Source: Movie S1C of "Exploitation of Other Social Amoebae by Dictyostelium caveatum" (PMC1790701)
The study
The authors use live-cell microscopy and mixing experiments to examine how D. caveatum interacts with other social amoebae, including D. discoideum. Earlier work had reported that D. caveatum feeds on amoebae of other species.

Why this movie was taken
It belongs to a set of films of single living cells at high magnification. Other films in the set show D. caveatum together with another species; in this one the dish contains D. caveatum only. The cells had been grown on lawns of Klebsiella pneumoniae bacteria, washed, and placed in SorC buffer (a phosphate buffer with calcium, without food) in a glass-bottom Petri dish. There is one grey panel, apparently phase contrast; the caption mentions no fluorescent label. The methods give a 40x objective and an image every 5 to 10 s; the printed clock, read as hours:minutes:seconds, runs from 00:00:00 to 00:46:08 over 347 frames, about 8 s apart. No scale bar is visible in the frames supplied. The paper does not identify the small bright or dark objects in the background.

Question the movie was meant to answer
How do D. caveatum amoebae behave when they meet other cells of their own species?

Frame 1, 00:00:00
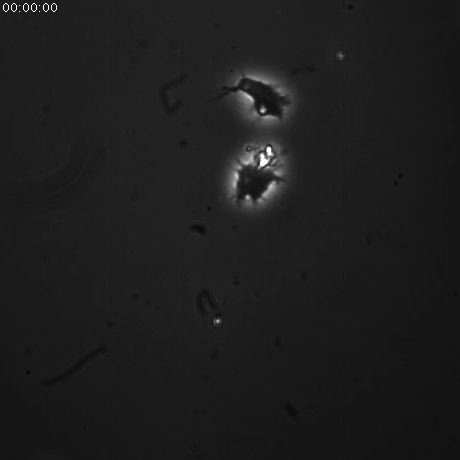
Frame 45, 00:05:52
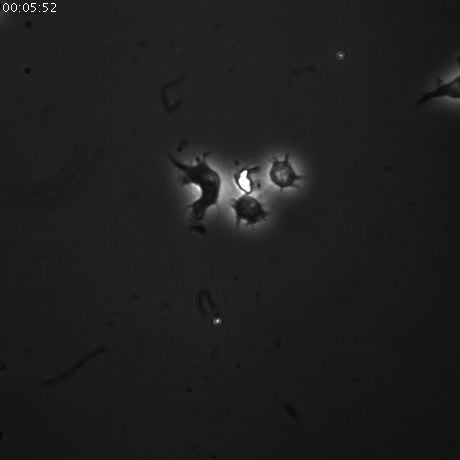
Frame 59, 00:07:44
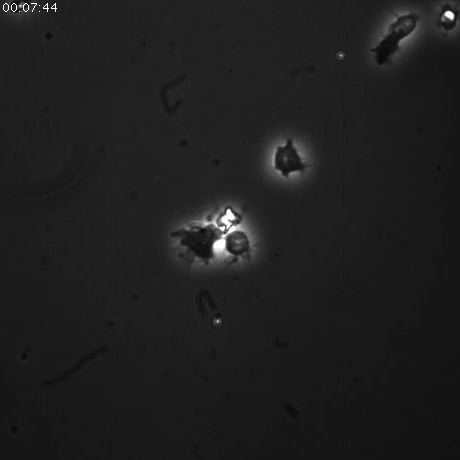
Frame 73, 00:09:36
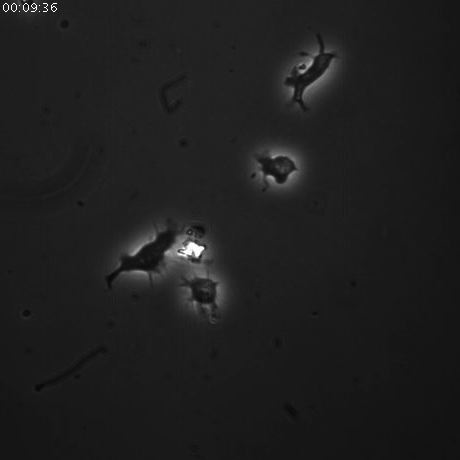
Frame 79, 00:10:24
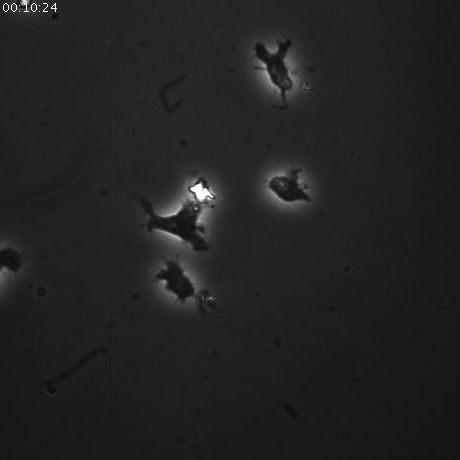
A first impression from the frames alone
A neighbour returns to lie against a dividing pair as the daughters separate: possible midwife behaviour. Seen: the roamer is near the lengthening cell, moves off, points a long process back toward the two rounded bodies at 00:03:52, and lies against both near their gap at 00:05:12. By 00:05:52 the daughters are clearly apart and the roamer has moved beyond them. Established knowledge: in some amoebae, including Entamoeba and D. discoideum, neighbours have been reported to approach dividing cells and help sever the link. Inference: similar assistance is possible here and would give a cooperative reading to a same-species contact. Chance, or attraction to the refractile material at the same place, is equally possible. The daughters already looked largely separate before the roamer arrived.

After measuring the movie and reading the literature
Passing amoeba stays clear of dividing neighbour's link
In the single cell division seen, a wandering amoeba came back as the two daughters parted, but its body stayed away from the link between them and ended up on a lump of debris; why it came back cannot be settled from one event.

This rests on one division and one neighbour. Whether neighbours approach dividing D. caveatum more than non-dividing cells cannot be tested here: no other D. caveatum division was noticed in this film or in three others.

The division itself is sound. A spiny cell beside a bright lump of debris stretches, furrows and becomes two equal rounded daughters; about 840 px becomes 435 and 441 px at frame 29. A second cell roams nearby, and the question is whether it acted as a 'midwife', helping to part the daughters.

Its movements do not show that. It touches the debris at frames 14-19, before any furrow, and moves off as the furrow forms, the gap growing from 18 to 49.5 px. From about frame 27 it sends a lobe back. The cell bodies part between about frames 29 and 35, when its body is 38-55 px from the bridge, more than one daughter width. It then goes round the outside of the upper daughter and at frame 40 lies on the debris, about 13 and 17 px from the daughters, not pressed against both. It is not seen to enter the furrow.

Several results limit this. The mask misses much of the roamer at frames 39-43, so those gaps may be overestimated, and fine filopodial contact is possible. A faint streak between the daughters at frames 42-46 could be a filopodium, a halo or a late thread, so the final cut is not dated; the roamer is then on the far side of the debris. The return is also well directed, with a 3-minute index of 0.82-0.92 toward the pair, although the index was positive before the furrow too.

The debris may explain the return. After frame 60 a cell is near it in 53.5% of frames, against 15% for random points. But from frame 217 the figure, 33.6%, is within the random range (95th percentile 42.8%), and cells drag the debris with them. Attraction to debris is therefore an inference, and attraction to the pair remains possible.

The source paper uses the film to show self-avoidance; in the passages read, it does not mention this division. In D. discoideum, midwife crossing is documented in a few percent of divisions and attributed to accidental attachment and cortical flow, not chemotaxis (PMC6562445). The crossing that defines it is not seen here. The best reading is an incidental encounter; the cause of the return is untested.

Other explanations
1. Attraction to the dividing pair without mechanical help: about 15%. For: directed return beginning around frames 27-28. Against: it moved off during furrowing, its index was already positive before the furrow, and it stopped on the debris. In D. discoideum the mean index toward dividing cells is only 0.066 (n=212). Not testable with n=1.
2. Midwife severing by the roamer: about 3%. For: timing; a faint streak between daughters at frames 42-46 could be a late thread. Against: no entry into the furrow; bodies parted with the roamer 38-55 px away; it is on the far side of the debris when the streak is seen.
3. Indirect help, by moving debris that adheres to the daughters: about 5%. For: the debris touches the lower daughter and moves with the roamer after frame 40. Against: daughters were already 15-17 px apart by frames 36-38.
4. Two cells parting, not a division: under 2%. Against: area conserved and halved equally.

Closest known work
Nearest opened: PMC6562445. In D. discoideum, neighbours cross the furrow in 1.8-4.1% of divisions, depending on density, and shorten cytokinesis from 183 to 143 s; furrow fluid did not attract cells (n=51), and the authors attribute the approach to accidental attachment plus cortical flow. It also describes the Entamoeba report (37% of cells followed the pipette) and earlier Dictyostelium reports; those originals were not opened. Same: a social amoeba beside a dividing neighbour. Different: here no crossing or furrow-directed sliding is seen, and debris confounds the site. Left as new: only that one D. caveatum cell passed near one division.
PMC1790701 (source, opened): self-avoidance on contact.
PMC5735089 (abstract only): lists cytokinesis modes A-D.
Five further searches found no D. caveatum division or midwife report.

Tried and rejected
Median-background threshold lost cells in halos; replaced with a local-contrast mask checked on overlays. First debris tracker followed the printed clock; replaced and checked with crops. Threshold repeat: the loosest setting merged cells with background and was rejected. Bridge intensity plateaus but cannot date the final cut. High-pass view showed a faint streak at frames 42-46, so an earlier claim to date the severing was withdrawn. Direction index computed from hand-corrected centroids; it went against wandering and is reported. Two candidate comparison pairs in S1A and S1B proved not to be divisions.

